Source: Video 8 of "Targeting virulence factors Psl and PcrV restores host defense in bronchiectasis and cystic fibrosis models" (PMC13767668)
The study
The authors put Pseudomonas aeruginosa embedded in agarose beads into the lungs of mice to model long-lasting, biofilm-associated infection, as in cystic fibrosis and bronchiectasis. They film immune cells in the lungs of living, anaesthetised, ventilated mice and test an antibody against two bacterial virulence factors.

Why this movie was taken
It is the earliest in a series following neutrophils at successive times after bead infection. The mouse is a Catchup mouse, whose neutrophils express tdTomato under control of the Ly6G promoter (red). Bacterial beads are green. No antibody treatment is described for this movie. Single panel, spinning-disk confocal intravital microscopy through a chest window, 10x objective; the methods give z-stacks 50 µm deep in 5 µm steps. Recorded from 15 minutes to 3 hours after infection; the printed clock starts at zero when recording starts and runs to about 2 h 45 min, 150 frames, so roughly 1.1 min apart. Scale bar 50 µm.

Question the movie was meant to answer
How do neutrophils in the lung behave, in number, movement and position relative to a bacterial bead, during the first hours after infection?

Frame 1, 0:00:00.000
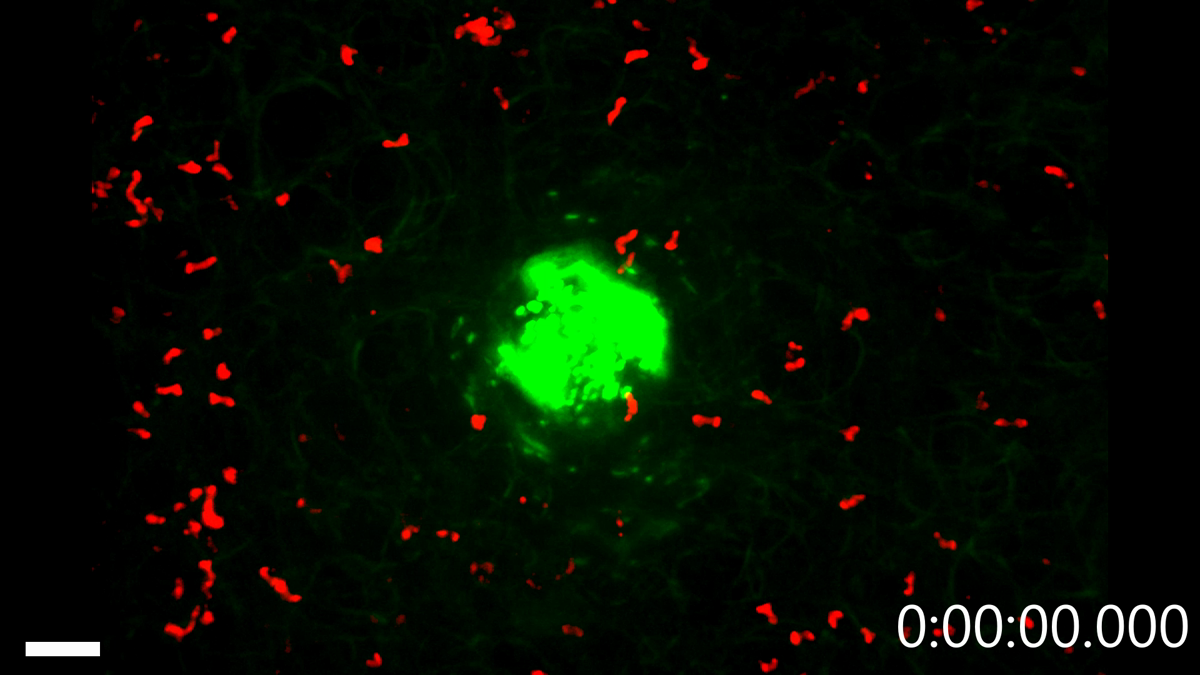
The system is the mouse lung's air sacs and their capillary mesh, now holding a bead of agarose packed with *Pseudomonas*. Healthy lung capillaries hold a standing pool of neutrophils, because many segments are narrower than the cell, so neutrophils must deform and pause. That pool lets the lung respond before new cells arrive from the bone marrow. Macrophages and epithelium, unlabelled here, normally sense bacterial products and release chemoattractants. Neutrophils then crawl, leave the vessels and swarm, with early arrivals releasing LTB4 to recruit others. The bead tests this response, since it is far too large for one neutrophil to engulf and its gel shields the bacteria.

About 15 minutes after infection, the response has barely begun. Ly6G-tdTomato neutrophils are scattered through the tissue as single cells and a few small groups, denser far to one side of the bead than around it. Many are elongated, bent or dumbbell-shaped, as expected of cells squeezed in capillaries, though vessels are unlabelled. The bead, roughly 110 µm across, is densely filled, with small bright flecks nearby that may be escaped bacteria, gel fragments or autofluorescence. Faint arcs probably trace alveolar walls. Only a few neutrophils lie at the bead's edge, one apparently touching it, which could be chance; a single frame cannot show whether any are being attracted.

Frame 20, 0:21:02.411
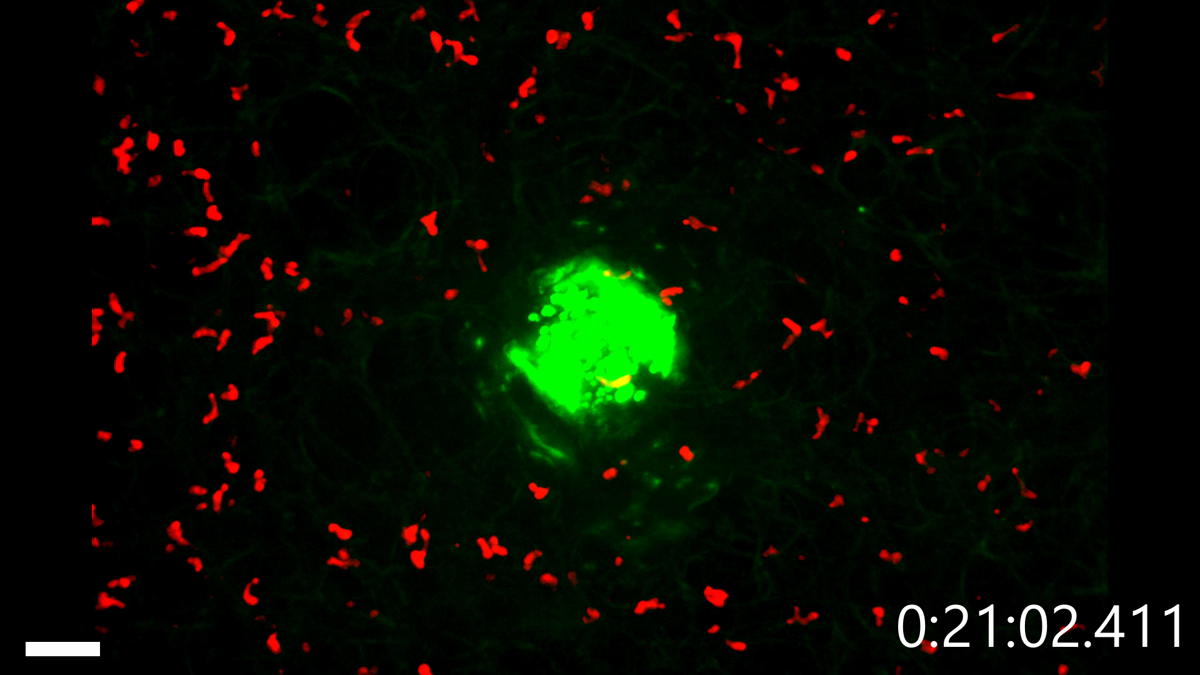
The lung is gathering neutrophils, but they are not yet swarming on the bead. Over 21 minutes the tdTomato-positive cells become clearly more numerous and spread more evenly through the tissue, while the bead's surroundings stay sparse. This rise probably reflects more circulating neutrophils lodging in activated capillaries, as vessels and neutrophils respond to bacterial products. Surgery, ventilation or a shift in imaging depth could also contribute.

Most neutrophils change position and shape within minutes, consistent with crawling or stop-and-go passage through narrow vessels. One elongated cell on the flank away from the bead instead keeps nearly the same place throughout, as a lodged cell would. A few neutrophils do reach the bead: signal overlaps its upper rim early, then its lower side. One cell could be patrolling the surface, but successive visitors, or cells passing above or below it, are equally possible. These contacts trigger no visible cluster, so any relay of LTB4 is probably still too weak. The bead remains largely intact.

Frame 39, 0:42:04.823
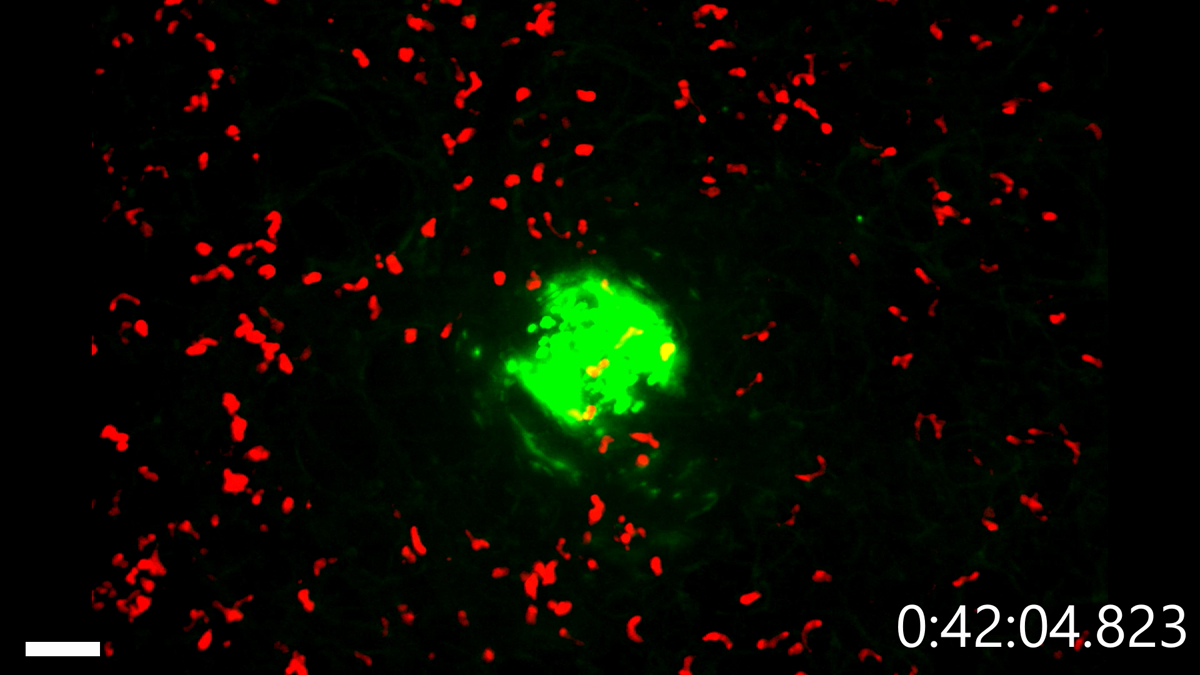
The lung keeps accumulating neutrophils, and they now approach the bead more closely, but there is still no stable swarm. TdTomato-positive cells increase above and below the bead and on the already crowded flank, to about twice the starting level, while the tissue immediately to either side stays sparser. One narrow line across the left side is an exception. A neutrophil sits on it from about 0:25 to 0:41, then moves roughly 15 µm toward the bead in about two minutes, while others appear at its bead end. That stop-and-go fits a cell crawling or released along a capillary or septum.

Signal overlapping the bead shifts between its rim and interior, growing from about two patches to several. This suggests neutrophils are exploring the surface and some are staying, although cells above or below the bead would look the same in projection.

Elsewhere, small flank groups form and break up within minutes, as expected of brief capillary crowding or weak, unsustained signalling. A denser group roughly 350 µm from the bead lasts from about 35 minutes onward; it could mark congested vessels or an unseen stimulus. The elongated cell noted earlier remains in place, supporting lodging. The bead shows no clear loss of bacterial signal, so contact has not yet become visible clearance.

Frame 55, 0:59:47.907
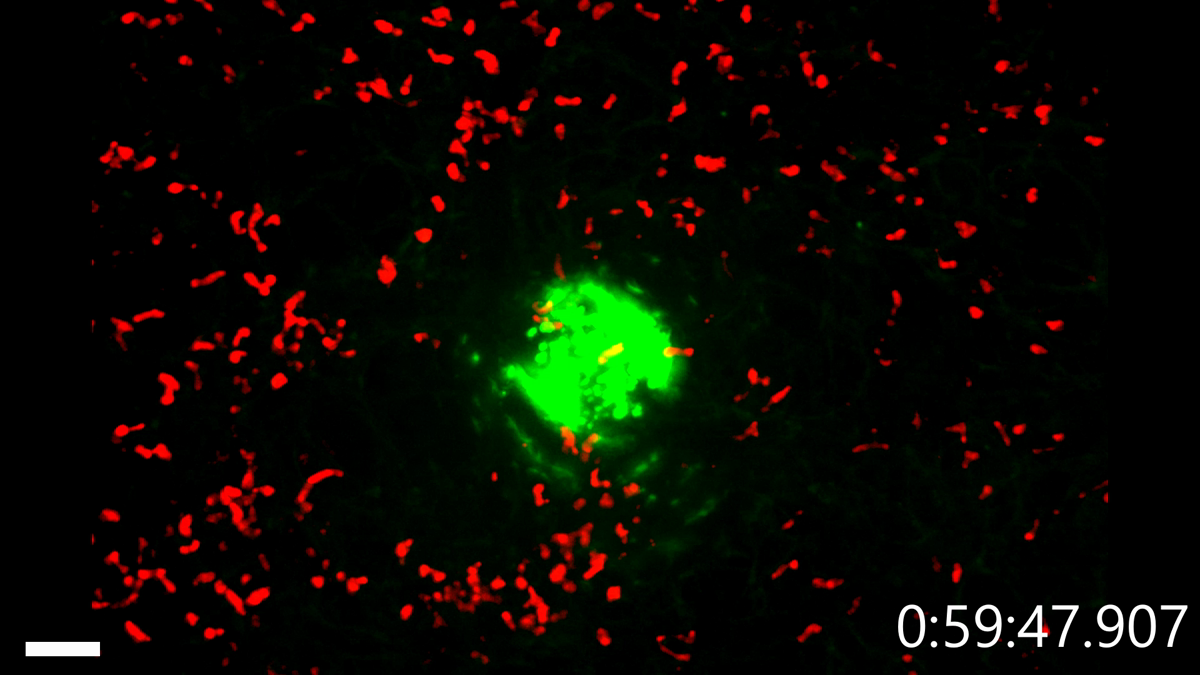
Neutrophils keep visiting the bead, but by about 75 minutes after infection they have not built a lasting swarm. TdTomato signal overlaps its interior and right-hand edge repeatedly, and by the end also its upper rim and lower tip. Shifting positions fit a few cells probing the gel while others come and go, though depth remains unresolved. The clearest local gain lies below the bead, where loosely spaced neutrophils now link its lower tip to a denser group. This could be early chemotaxis, or traffic confined to perfused vessels. The tissue at the bead's left stays nearly empty apart from a few cells on the line already in use, perhaps because the rest is airspace or poorly perfused, so attraction alone may not set where cells gather.

On the far flank, the dense group noted earlier persists to about 51 minutes, then loosens as smaller groups form elsewhere. Its dispersal favours temporary capillary crowding or aborted LTB4 relay over a sustained swarm. Meanwhile neutrophils across the whole tissue keep increasing, by roughly another 30% over these 18 minutes. The lung is therefore still trapping or recruiting cells faster than it releases them, and the bead shows no clear bacterial loss.

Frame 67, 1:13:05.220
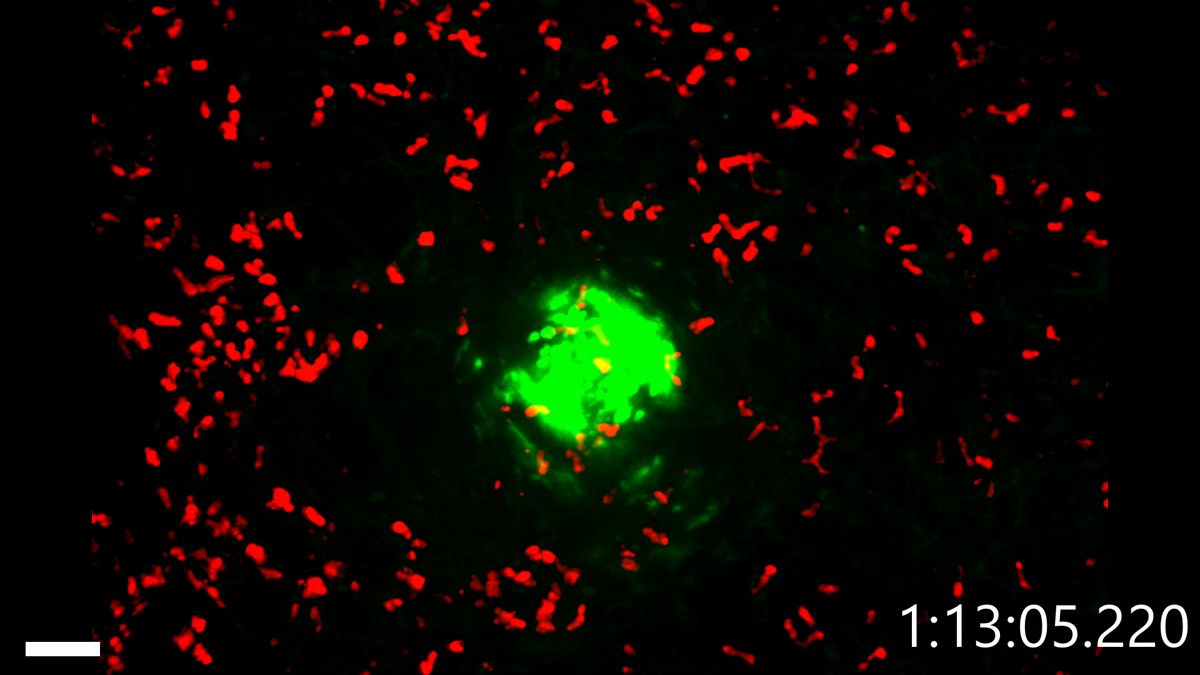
Neutrophils are still redistributing through the lung more than converging on the bead, and their rise is slowing: after reaching about three times the starting level near 1:06, their coverage of the tissue levels off. On the far flank, tdTomato-positive cells break up one group and form others within minutes. By the end they crowd level with the bead, with a compact cluster at the margin facing it. One cell at the outer edge stays put throughout while its neighbours move, again supporting lodging beside active traffic. Rounder cells in the new crowd may be pausing or changing mode, but a change in focal plane could look similar.

The crowd pushes into the flank end of the near-empty zone but does not cross it; only single cells appear at the bead end of the narrow line. That persistent boundary favours a structural limit, perhaps airspace lacking capillaries, over weak attraction alone. Below the bead, the earlier link thins and neutrophils form a loose ring, probably in capillaries around an alveolus, so that local gain was not steady chemotaxis. Overlap with the bead keeps shifting and ends as several patches, mostly along its lower side, without a stable swarm or clear bacterial loss.

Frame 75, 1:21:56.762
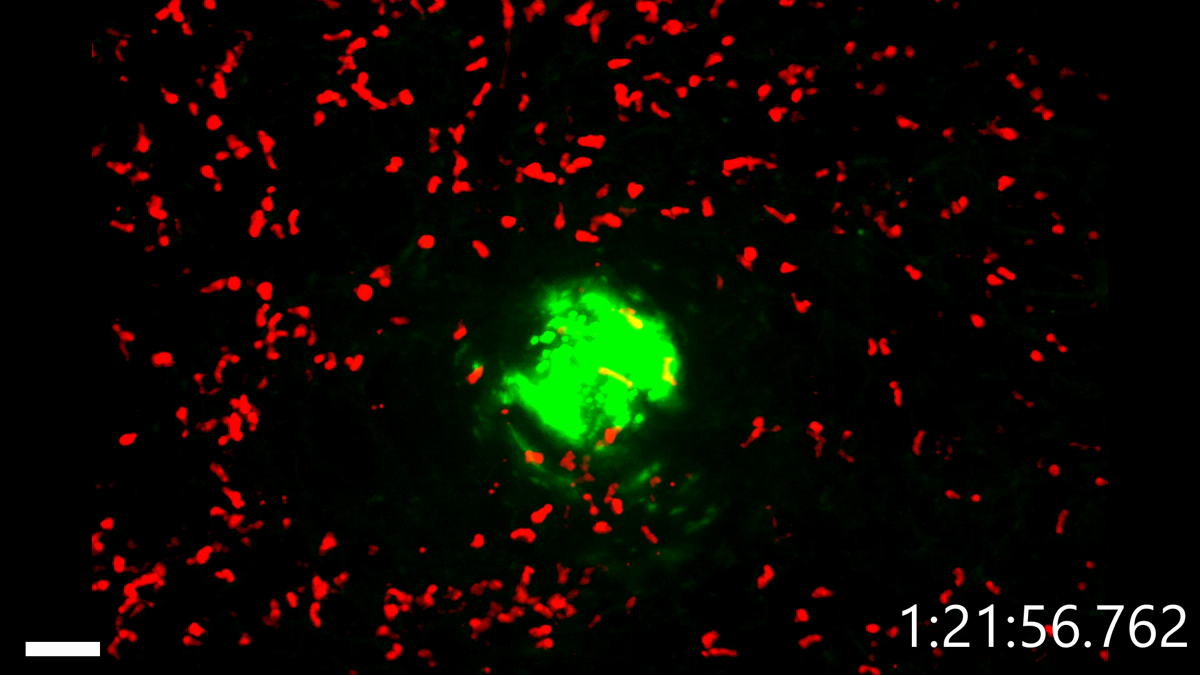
Neutrophils are shifting toward the bead from above and below, while the far-flank crowd breaks up. The compact cluster facing the bead disperses within about three minutes and the flank thins, with only smaller, brief groups re-forming. That again argues against a self-sustaining LTB4 swarm there. Only isolated neutrophils appear along the narrow line through the near-empty zone, so the dispersing crowd did not march to the bead as a group.

Above the bead, more tdTomato-positive cells now lie within a bead's width of it. Below, the loose ring gives way to a band, with scattered neutrophils reaching up to the bead's lower tip. This fits weak attraction along permissive routes, but the link below has formed and thinned before.

In the last few minutes a neutrophil also reaches a bright fleck beside the bead and stays through the last frame. If that fleck is escaped bacteria, it would be small enough to engulf, but overlap alone does not show uptake. On the bead, thin, bent cells suggest probing of its surface, still without a stable swarm or clear bacterial loss.

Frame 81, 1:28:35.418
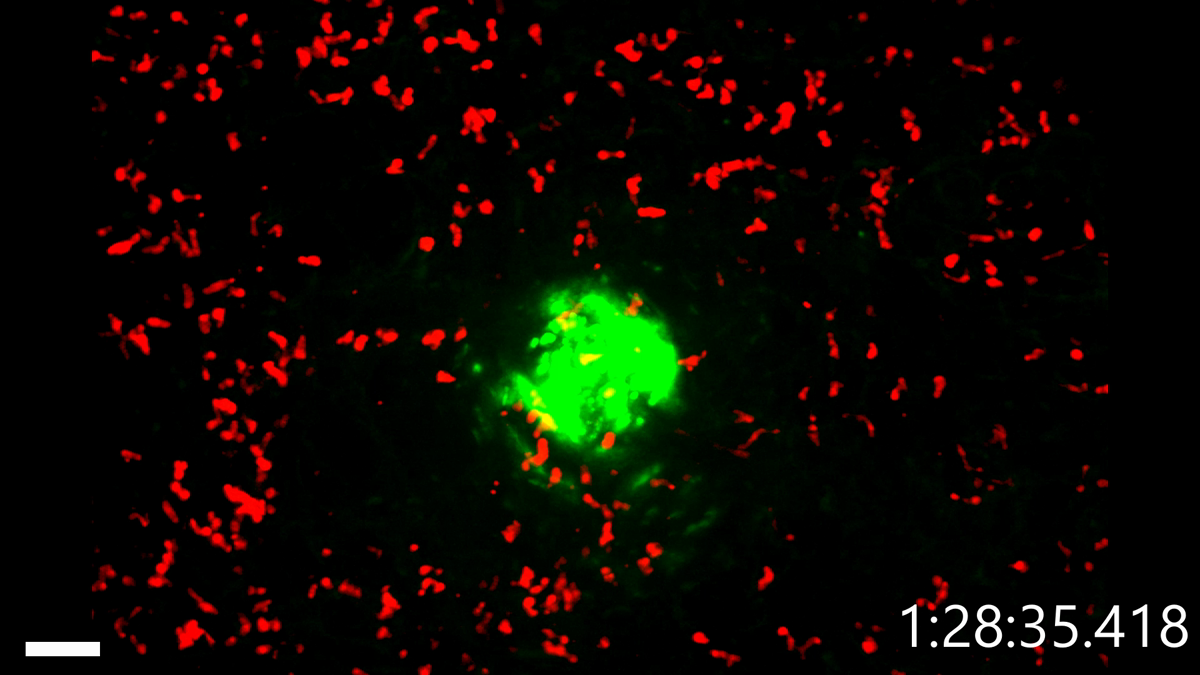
Neutrophils now line the narrow track across the near-empty zone as a file, where earlier only one or two were on it at a time. After isolated cells enter it, about five or six tdTomato-positive cells span it over the last minute or so, ending just short of the bead. The tissue immediately above and below that line stays nearly empty. Repeated use from about 0:25 onward supports one passable route, such as a capillary or alveolar septum. Single file could reflect flow or crawling in a vessel, perhaps with attraction, rather than chemotaxis alone.

The neutrophil at the bright fleck bends around it, then lies clear of it by the end, while the fleck remains in place, so that contact shows no complete uptake. At the bead's right edge, a neutrophil straddles the rim in every frame from about 1:23, the longest unbroken contact there so far, and signal builds along the lower left. Above the bead the recent gain thins, and flank clusters still form and dissolve, so a stable swarm has not formed and bacterial loss is not evident.

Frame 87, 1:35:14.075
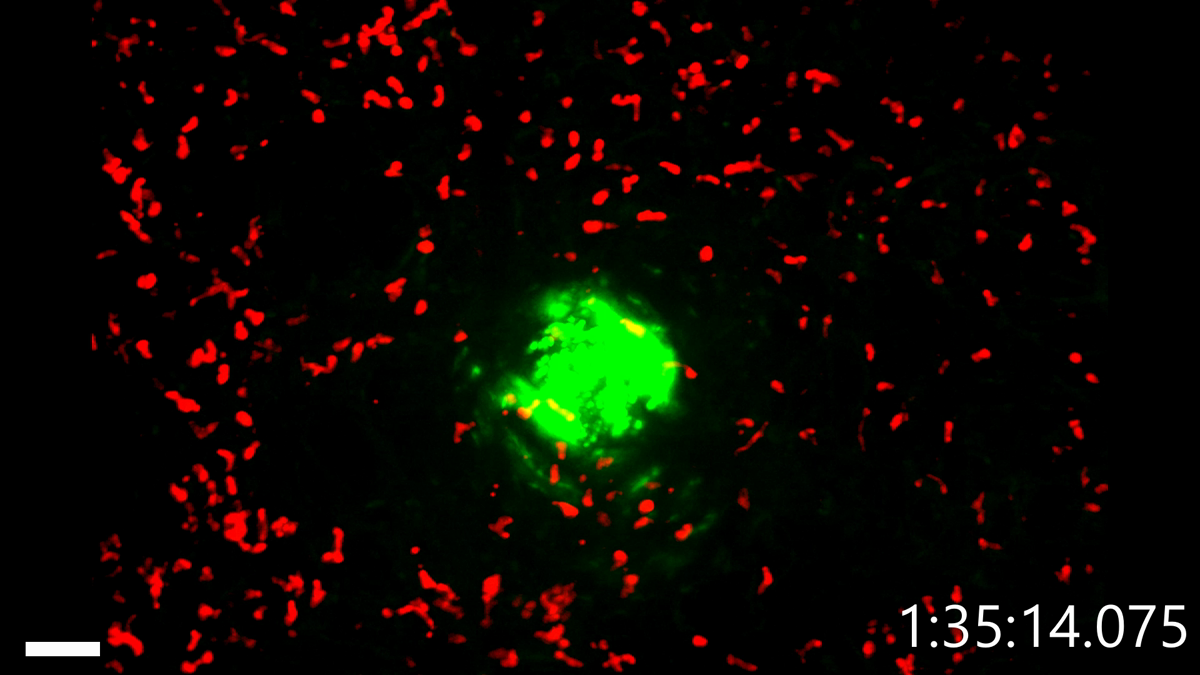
The route across the near-empty zone keeps being used, though its file of neutrophils does not last. The file holds for about two minutes, then breaks up, and by the end new cells occupy mainly the flank end of the same line. Repeated use supports a fixed path such as a capillary or septum, but the cells' direction along it is not resolved here. At its bead end the same spot stays occupied, by either one lodged cell or successive arrivals.

Just beside that spot, what is probably a single neutrophil waits about three minutes, steps down along the bead's flank, then pauses again, the stop-and-go expected of a cell crawling through narrow spaces.

On the bead, thin, bent cells lie along its lower-left side and upper-right rim, consistent with continued probing. The contact at the right edge has now lasted about 12 minutes without a break, so at least one neutrophil, or a close succession, is held there rather than visiting. Neutrophils below the bead become more dispersed, while a compact group on the far flank forms and is already loosening. Local contact is therefore still not turning into a swarm, and the bead shows no clear bacterial loss.

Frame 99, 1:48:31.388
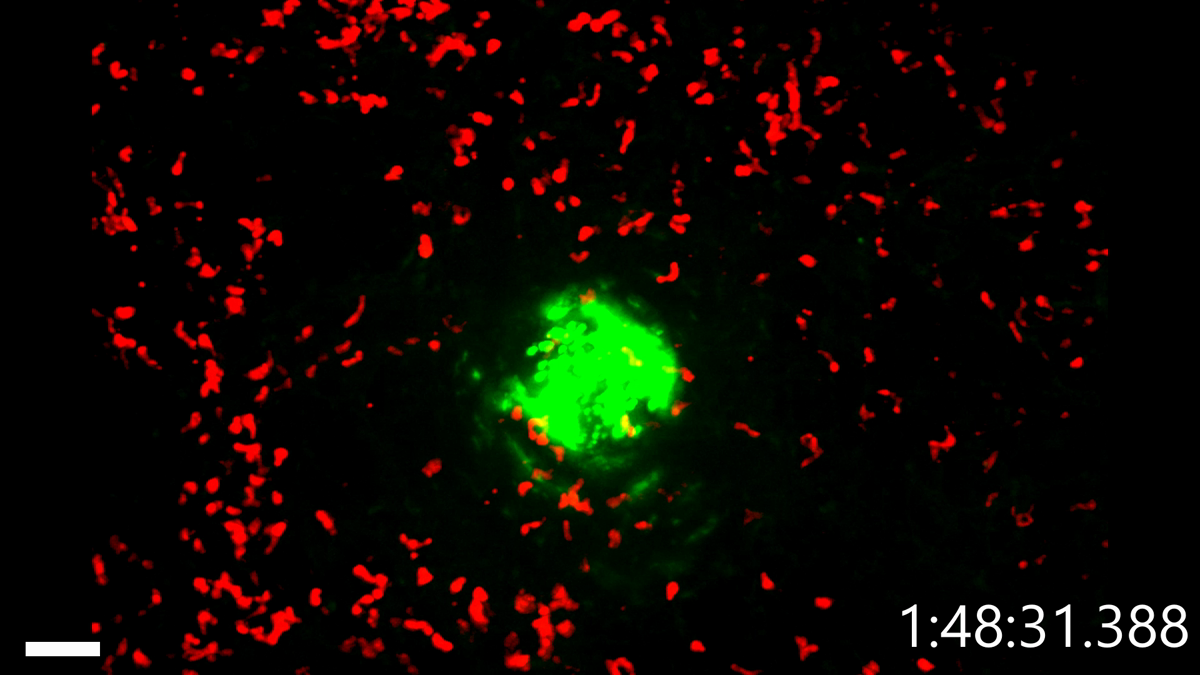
Neutrophils remain in transit around the bead, and individual cells that stop there do not visibly recruit others. The cell that had stepped down beside the bead, apparently the same one, moves a little farther down, then holds its place for about 11 minutes. By the end, a rounder cell lies roughly 20-25 µm farther from the bead. If this is the same neutrophil, it has moved away, so its long pause reflected lodging more than a commitment to attack. At the bead's right edge, by contrast, contact continues without a break, now for about 25 minutes, by one neutrophil or close successors.

The track across the near-empty zone keeps filling and thinning, and is again sparsely lined at the end; just above it, an elongated cell stays put for about three minutes. On the outer flank, the elongated cell lodged since the first minutes thins and is lost from its place near 1:42. Nearby, the compact group dissolves within about four minutes, then cells briefly curl into small rings, probably around capillary meshes or unlabelled cells, before lining up along the zone's edge.

Above and to the right of the bead, about 200 µm away, another group gathers. Contacts recur along the bead's lower rim, with a small knot just below it, but there is still no stable swarm or clear bacterial loss.

